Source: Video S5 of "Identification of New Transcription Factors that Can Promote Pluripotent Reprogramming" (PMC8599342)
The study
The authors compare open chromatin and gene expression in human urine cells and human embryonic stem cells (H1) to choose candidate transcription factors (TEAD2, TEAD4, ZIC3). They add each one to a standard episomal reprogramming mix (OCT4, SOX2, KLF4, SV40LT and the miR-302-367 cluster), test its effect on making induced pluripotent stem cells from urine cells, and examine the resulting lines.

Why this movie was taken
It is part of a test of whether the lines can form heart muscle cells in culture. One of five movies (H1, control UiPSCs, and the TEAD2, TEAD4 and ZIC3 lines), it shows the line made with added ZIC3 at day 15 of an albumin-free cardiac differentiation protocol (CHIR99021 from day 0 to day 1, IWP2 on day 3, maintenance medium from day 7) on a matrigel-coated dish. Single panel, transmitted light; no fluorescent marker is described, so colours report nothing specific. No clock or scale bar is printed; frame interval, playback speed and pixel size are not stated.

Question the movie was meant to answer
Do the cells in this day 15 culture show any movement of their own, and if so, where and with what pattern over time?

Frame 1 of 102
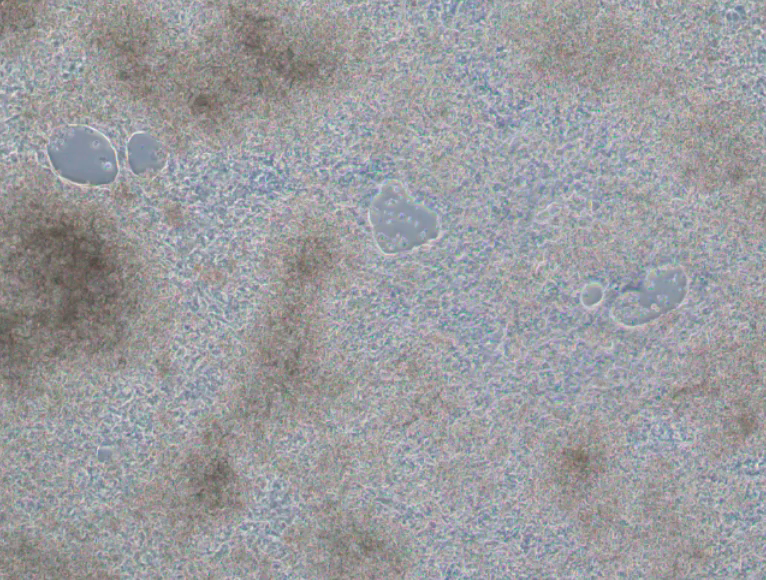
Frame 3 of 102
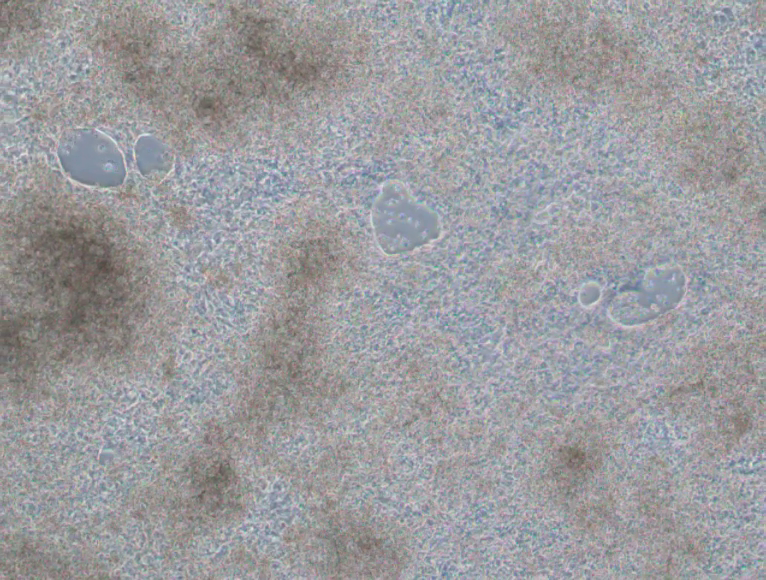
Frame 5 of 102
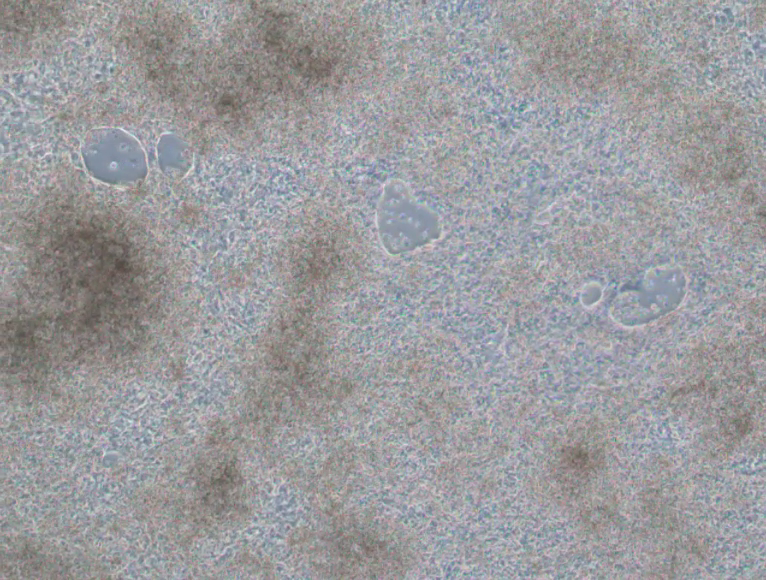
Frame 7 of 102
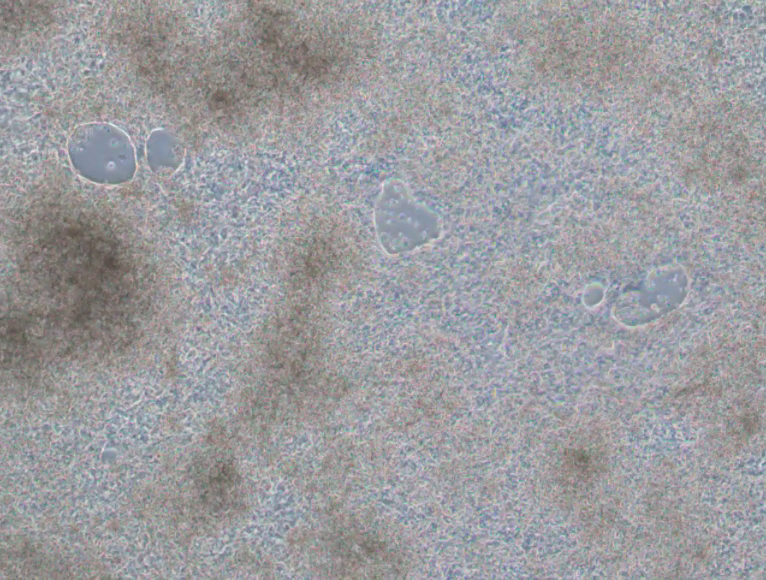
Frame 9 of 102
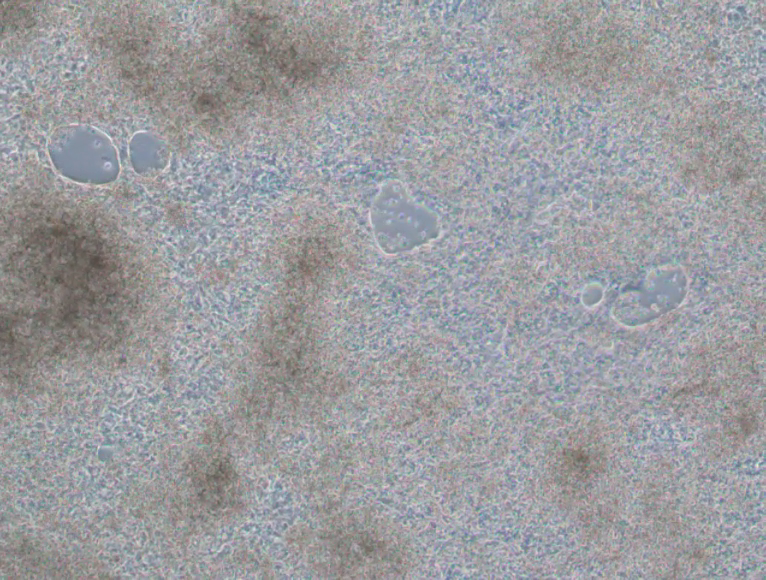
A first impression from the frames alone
The beating tissue travels round a closed loop: it goes in along one path and comes back along another. The earlier notes treat the beat as a stroke along one axis. Re-reading the close-ups, the paired openings also move at right angles to that axis. During the inward stroke (frames 3, 12, 44, 52, 61, 93, 102) they sit nearer the thick patch below. During the return (6, 7, 15, 24, 32, 42, 47, 50, 58, 64, 73, 81, 90, 99) they sit nearer the patch above, beyond their resting level (1, 9, 18, 26, 76, 92). By eye the loop is about a seventh as wide as the inward travel. The sideways shift comes first: at frames 44, 52 and 93 it is already near its maximum while most inward travel is still to come. It reverses quickly after the peak, as between frames 5 and 6. The upper patch shares the loop, perhaps with larger sideways travel; the lower patch and loose bodies show little of it, so whole-frame shake is unlikely. One contractile zone that shortens and recoils elastically would retrace its path. A loop implies that the net pull rotates during each beat, probably because cardiomyocytes with different fibre directions or positions contract in sequence; viscoelastic drag could also contribute.

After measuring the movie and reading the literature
Beating heart-cell sheet moves in closed loops
In one dish of lab-grown heart cells, tissue goes out along one path and returns along another on every beat, while some regions of the sheet reach full shortening before others; why they are out of step was not tested.

A sheet of heart cells that shortened in one place and sprang back would carry each point out and home along one line. In this day 15 culture it does not. The larger opening follows a flat loop, about 32 px long, lying toward the lower patch on the way in and toward the upper patch on the return. The loop is present in 11 of 11 measurable beats, 3.81 +/- 0.07 px wide against 0.08 px scatter. The first reader's shape, width and 'sideways first' order hold.

Two details change. The lower patch loops too (3.55 px, 12 of 12 beats). And frames sample the beat unevenly, so durations cannot be read. Uneven sampling cannot make a loop, because both coordinates come from one image. Shake cannot either: the right-centre tissue barely moves in y, and oppositely (r = -0.80). About 110 of 185 moving points have clearly open loops; the rest are narrow.

Two motion patterns, 85% and 14% of variance, run out of step. In 10 of 10 inbound frames the right corners are at 81-96% of their full shortening while the middle band is at 30-31%; in 10 of 10 post-peak frames the corners are near rest and the middle band still holds 44-50%. Shortening axes differ between regions. The simplest reading is that regions contract out of step and the pull therefore turns. But it is not a tidy wave: the lower-middle region starts as early as the corners, and corners and middle band half-relax almost together (states 16 and 17). The corners' early fall may partly be stretch by the middle band.

What is seen is strain out of step. Cause is untested: no calcium, voltage or sarcomere record exists, depth is unresolved and no viscoelastic model was run. Drag alone poorly explains far corners leading the middle band, but may shape the slow return.

The loop is ordinary in this material. All 4 of 4 other movies, including H1 and the control line, show proportionally wider loops (0.15-0.23 against 0.12), so it says nothing about ZIC3. Strain order was not measured in those four.

In the passages and Fig. 4 read, the source paper reports only that the cells contract. Beat-conserved loops are known on hearts in situ (PMC5387404). Staggered contractile centres and multiphasic regional contraction are known in iPSC-cardiomyocyte sheets (PMC5583397, PMC7511828, PMC9299844). What remains is a loop map in such a culture, a new case of known behaviour.

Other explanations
1) One contractile zone plus viscoelastic drag (about 14% as main cause; likely contributes). For: tissue is viscoelastic, and PMC5387404 gives this cause for in-situ heart loops; half-relaxation is nearly simultaneous (16 against 17) and a slow mid-band tail is seen. Against: corners reach 81-96% of their shortening when the mid-band is at 30-31%, in 10 of 10 frames; drag from a single mid-band zone should make the far corners lag. No model was run, so it is disfavoured, not excluded.
2) Depth motion or tilt of thick tissue seen as sideways shift (about 4%). Not tested (single plane). Against: loops vary smoothly through thin sheet and sharp margins.
3) Camera, dish or screen-recording shake (<1%): r = -0.80 between zones and opposite movement at opposite edges.
4) Uneven frame sampling (<1% for the loop): distorts time, not path, since x and y share a frame.
5) One beat copied and looped, inflating repeatability (<5%): slow creep over four beats argues against; the noise test was inconclusive.
6) Contraction starting outside the field at right: compatible with the data, since the leading corners touch the border.

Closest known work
Nearest for the observation: PMC5387404 (opened), markers on in-situ beating hearts follow every beat 'a well-conserved contraction-relaxation trajectory, which was a kind of hysteresis loop', ascribed to viscoelasticity. Same: beat-conserved loop of a tissue marker. Differs: whole heart, other cause.
Nearest for the mechanism: PMC5583397 (opened), optical flow and convergence in iPSC-cardiomyocyte cultures separate contractile centres from passive tissue, show delayed phases and contractile waves. Same mechanism and kind of measure; no orbit in passages read.
PMC7511828 (opened): hiPSC-CM sheets start contracting at multiple sites, relax from the centre, possibly passively stretched. Order differs by region; no closed paths in passages read.
PMC9299844 (opened): monolayers on rigid surfaces show multiphasic regional contraction despite identical action potentials; stronger cells stretch weaker ones. A close explanation; no closed 2D paths in passages read.
PMC6895104 (opened): strain, multiple origins, propagation and opposing shear in beating tissue; no orbit found.
PMC3984432 (opened): single hiPSC-CMs without a main axis. PMC5591919 and PMC10643565, opened: no loop found in passages read.
Left as new: only a map of loop width and sense in this kind of culture.

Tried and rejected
Parallel tracking returned nothing, redone serially. Folding on a fixed period leaves scatter because sampling is uneven; states were ordered by loop position instead. Duplicate-frame noise test inconclusive: same-state pairs 0.51, near-state pairs 0.56. First TEAD2 tracking failed because the reference frame 90 is a computer desktop; redone on frames 1-78. Grid points near y 208 below the openings give false strain blocks; low-score points were excluded from the regional fits. A clean right-to-left wave with earlier relaxation was considered and dropped: lower-middle rises early and half-relaxation is nearly simultaneous. Not run: viscoelastic model, synthetic null, shuffle test, regional strain order in the other four movies (calls exhausted).

